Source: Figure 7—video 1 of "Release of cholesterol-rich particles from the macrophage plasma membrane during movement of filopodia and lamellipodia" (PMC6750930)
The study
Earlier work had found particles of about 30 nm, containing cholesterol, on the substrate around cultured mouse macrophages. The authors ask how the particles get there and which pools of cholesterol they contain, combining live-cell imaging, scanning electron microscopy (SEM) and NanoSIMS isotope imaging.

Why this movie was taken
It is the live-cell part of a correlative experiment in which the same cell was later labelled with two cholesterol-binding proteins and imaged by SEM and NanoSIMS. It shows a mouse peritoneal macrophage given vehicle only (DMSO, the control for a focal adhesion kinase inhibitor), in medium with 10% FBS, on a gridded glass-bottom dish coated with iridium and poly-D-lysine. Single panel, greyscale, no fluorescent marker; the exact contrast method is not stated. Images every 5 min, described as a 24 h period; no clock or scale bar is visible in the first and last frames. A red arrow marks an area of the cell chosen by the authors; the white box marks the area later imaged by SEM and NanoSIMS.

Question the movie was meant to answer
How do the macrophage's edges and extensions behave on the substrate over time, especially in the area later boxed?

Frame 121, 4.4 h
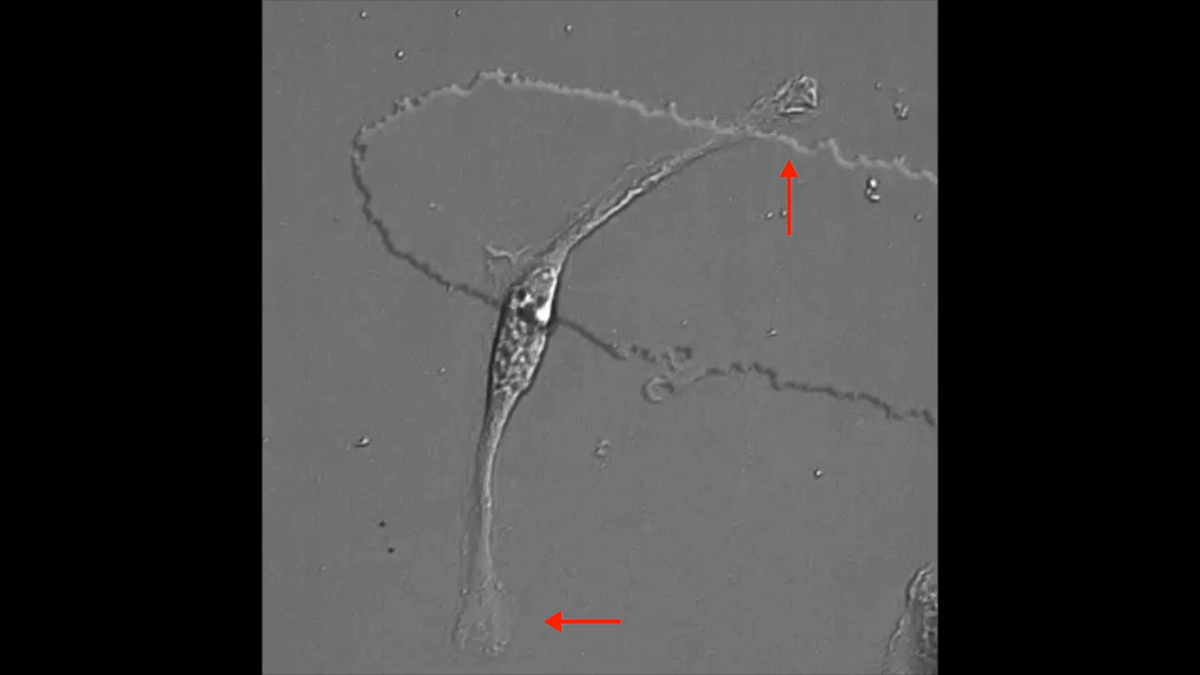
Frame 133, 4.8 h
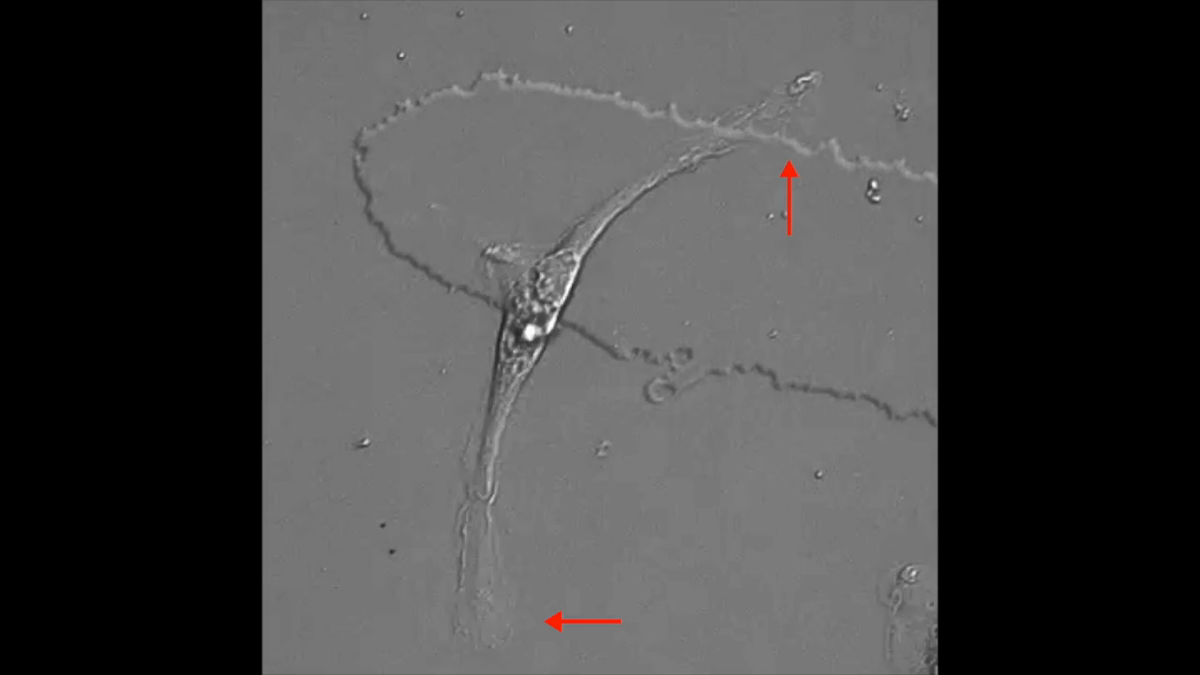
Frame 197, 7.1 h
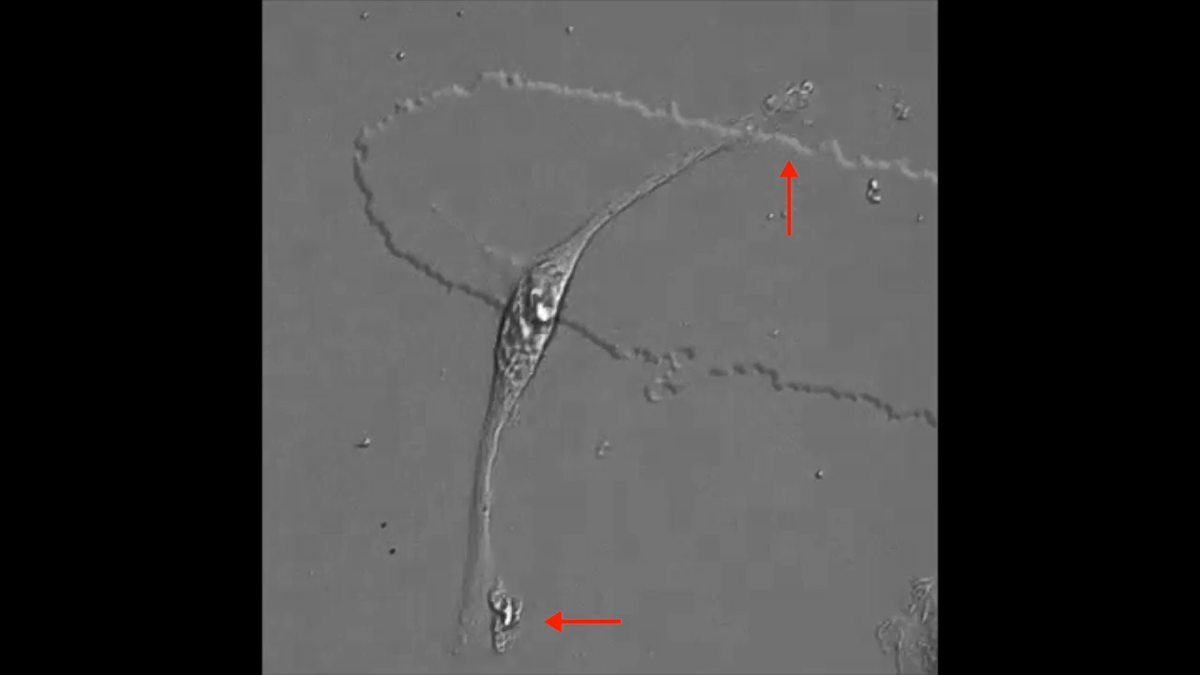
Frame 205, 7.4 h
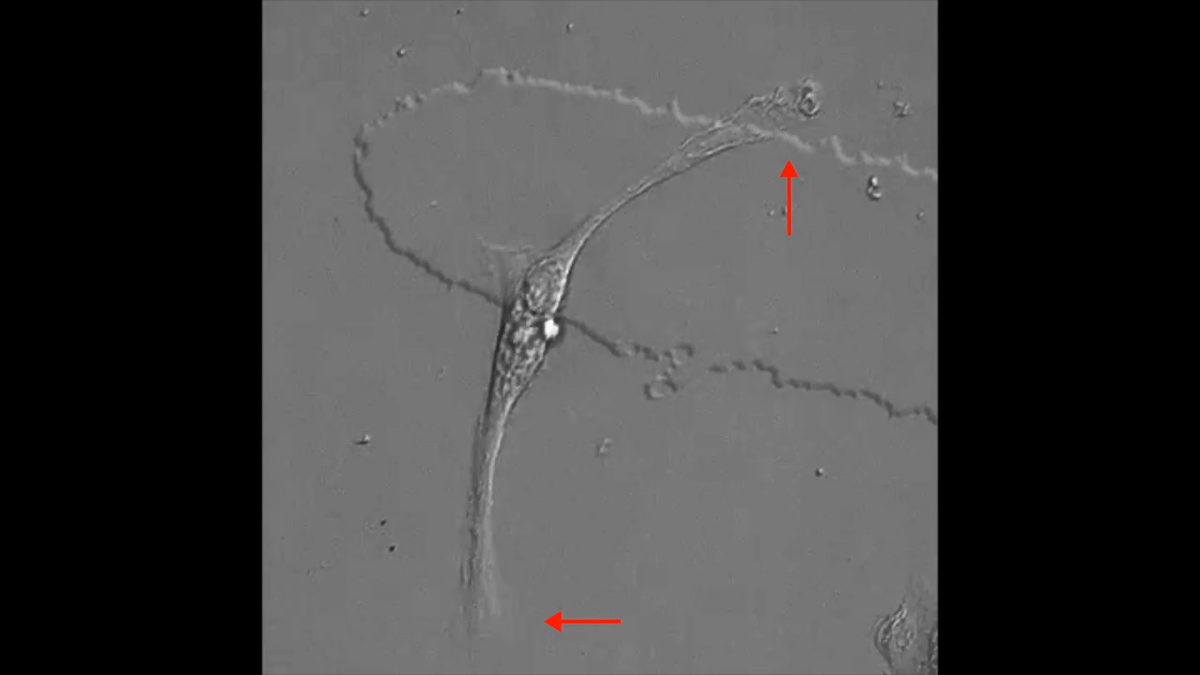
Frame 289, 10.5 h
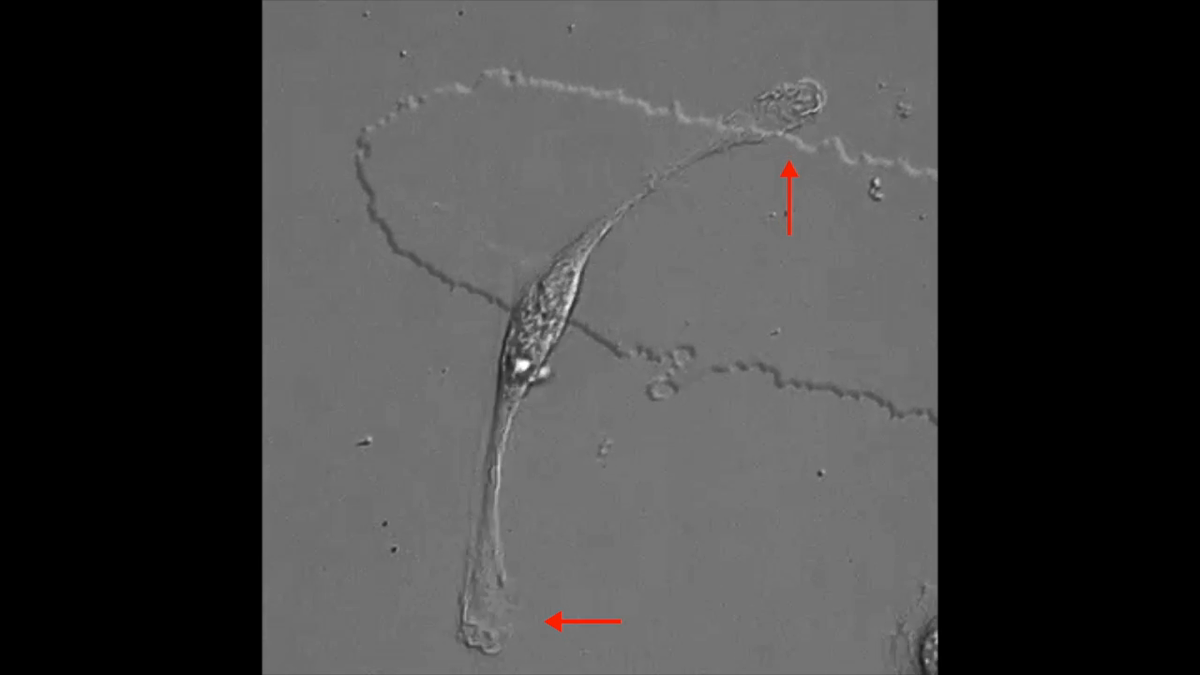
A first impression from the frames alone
The neck between arm and far patch lies on the engraved line, so the patch's apparent autonomy may be a substrate effect. Seen: when shaft and patch look separate, the shaft often ends at or near the engraved line and the ruffled lobe lies beyond it (4.4, 6.9, 10.5, 13.6, 16.4, 17.8 h). At 17.8 h a sharp contour lies at this crossing. At 14.8, 19.9 and 21.2 h cytoplasm stops shorter, so the line is not the only stopping place. My notes treated the line as background and explained the isolation by a film too thin to see. Inference: a topographic step or a break in the iridium/poly-D-lysine coat could pin membrane, block granular cytoplasm or hold a separate adhesion site, making one tip semi-independent. Alternatively, the line's own relief contrast may hide a normal bridge. Established: cells respond to micrometre-scale grooves and to changes in coating. This matters because the boxed area includes this crossing.

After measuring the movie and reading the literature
Scratch-like line does not cut off cell tip
In the one macrophage filmed crossing a line on the dish, the arm seems to break off from its ruffling tip near that line, but the breaks occur at many places, a similar faint stretch forms in its other arm on plain ground, and electron microscopy after filming shows one continuous arm crossing the line.

Limits first. This is one cell crossing one line. The line's height, its coating and matched arms elsewhere could not be tested, and nothing marks membrane during filming. The cause of the faint stretch is therefore inferred.

The question was whether the line separates the ruffling tip from its arm. The arm does cross the line obliquely just before the tip, and the shaft often fades near it. In other frames its outline crosses unbroken, or the shaft stops short.

I registered 221 distinct images and ran the first reader's own test: where does the thick cytoplasm stop? Of 174 images with a clear fall, 28 fall within 10 pixels of the line and 36 in the next window beyond; the rest spread along the arm. An artificial stop at the line was found in 192 of 216, so strong pinning would have been seen. Against this, 72 of 174 falls lie at or just past the line, a mild excess; the plain-ground arm shows comparable bunching, 62 of 142.

The faintest point lies about 28 pixels beyond the crossing, roughly 4-5 micrometres. Across the arm the line shifts 25 pixels but the neck only a few (slope 0.08). The lower arm, on plain ground, has necks in 124 of 218 images against 137 of 218. A first, masked measure gave the upper arm many more gaps, but shifting the mask moved the cluster, so I rejected it. Unmasked, some excess of deep necks remains (138 against 92), so a small effect of the line is not excluded.

The SEM after filming shows one continuous arm over the line and ridged cytoplasm in the tip; NanoSIMS shows a continuous tip within its field. That establishes the endpoint only. The likeliest reading, about 70%, is a flat, low-contrast lamella behind the ruffle.

A side effect remains possible. Just right of the crossing the cell is active above the line in 207-208 of 221 images and below it in 41-42, some of those from line residue. In SEM part of the particle lawn's lower rim follows the line, then leaves it. In Fig. 1 particles lie beyond a similar line, so such lines are no general barrier. Guidance by edges is known; its role here is untested.

The source passages read do not discuss the line, nor does the reporting form. No opened movie of three repeats the crossing. Verdict: observation partly right, isolation by the line not supported, interest low.

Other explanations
1) The line pins membrane or blocks cytoplasm and makes the tip semi-independent: about 10%. For: 72/174 falls at or just past it, frame 489. Against: 28/174 at the line itself, slope 0.08, plain-ground necks, textured tip beyond the line in SEM.
2) The line's relief hides a normal bridge at the crossing: partial contributor, about 40%. It cannot explain a neck 28 px beyond or the lower-arm necks.
3) The line does not block the arm but weakly steers the tip's lower margin: about 25%, compatible with the best explanation. For: 41-42 v 207-208 of 221 images below/above; part of the lawn's lower rim follows the wavy line in SEM. Against: the cell does go below (up to 42/221, some of it residue), the arm crosses freely, the lawn leaves the line further right, and a particle rim lies beyond a similar line in Fig. 1 bottom. An arm bending there by chance is not excluded.
4) Compression, drift, repeats: removed or minor; smeared frames such as 25 and 365 make some fades unreliable.
Percentages for 2 and 3 are not exclusive of the others.

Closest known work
PMC6750930 (source; opened, checks and figures): same cell; displays the continuous arm and the lawn; does not analyse the line in the passages read.
PMC7642591 (contact guidance review; opened by keyword passages) is the nearest other paper: cells react at lines of discontinuity; axons turn at deep edges but cross shallow ones; it cites a 1996 study of murine macrophages on nanometric topography (not opened). Same: a protrusion's margin may follow a surface edge. Differs: engineered grooves, no particle lawn.
PMC9417336, PMC13413221 (openings only): neurites and MC3T3-E1 cells on steps. PMC11473597 (opening only): migrasomes.
Left as new: only the untested possibility, in one cell, that an edge also limits part of a macrophage's particle lawn.

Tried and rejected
(a) Line-masked trough detection: striking cluster just past the line, rejected because it moved with a shifted mask and the same mask made lower-arm necks (92 to 140-145). (b) Trough against tip position, to tell substrate-fixed from tip-fixed necks: slope 0.32 upper, 0.97 lower; this would favour a substrate-fixed neck, but the upper value used the biased mask, so it is undecided rather than against. (c) Occupancy within about 10 px of the line: contaminated by line residue. (d) First run failed for memory. (e) Figure files not available for pixel measurement, so SEM statements are by eye.

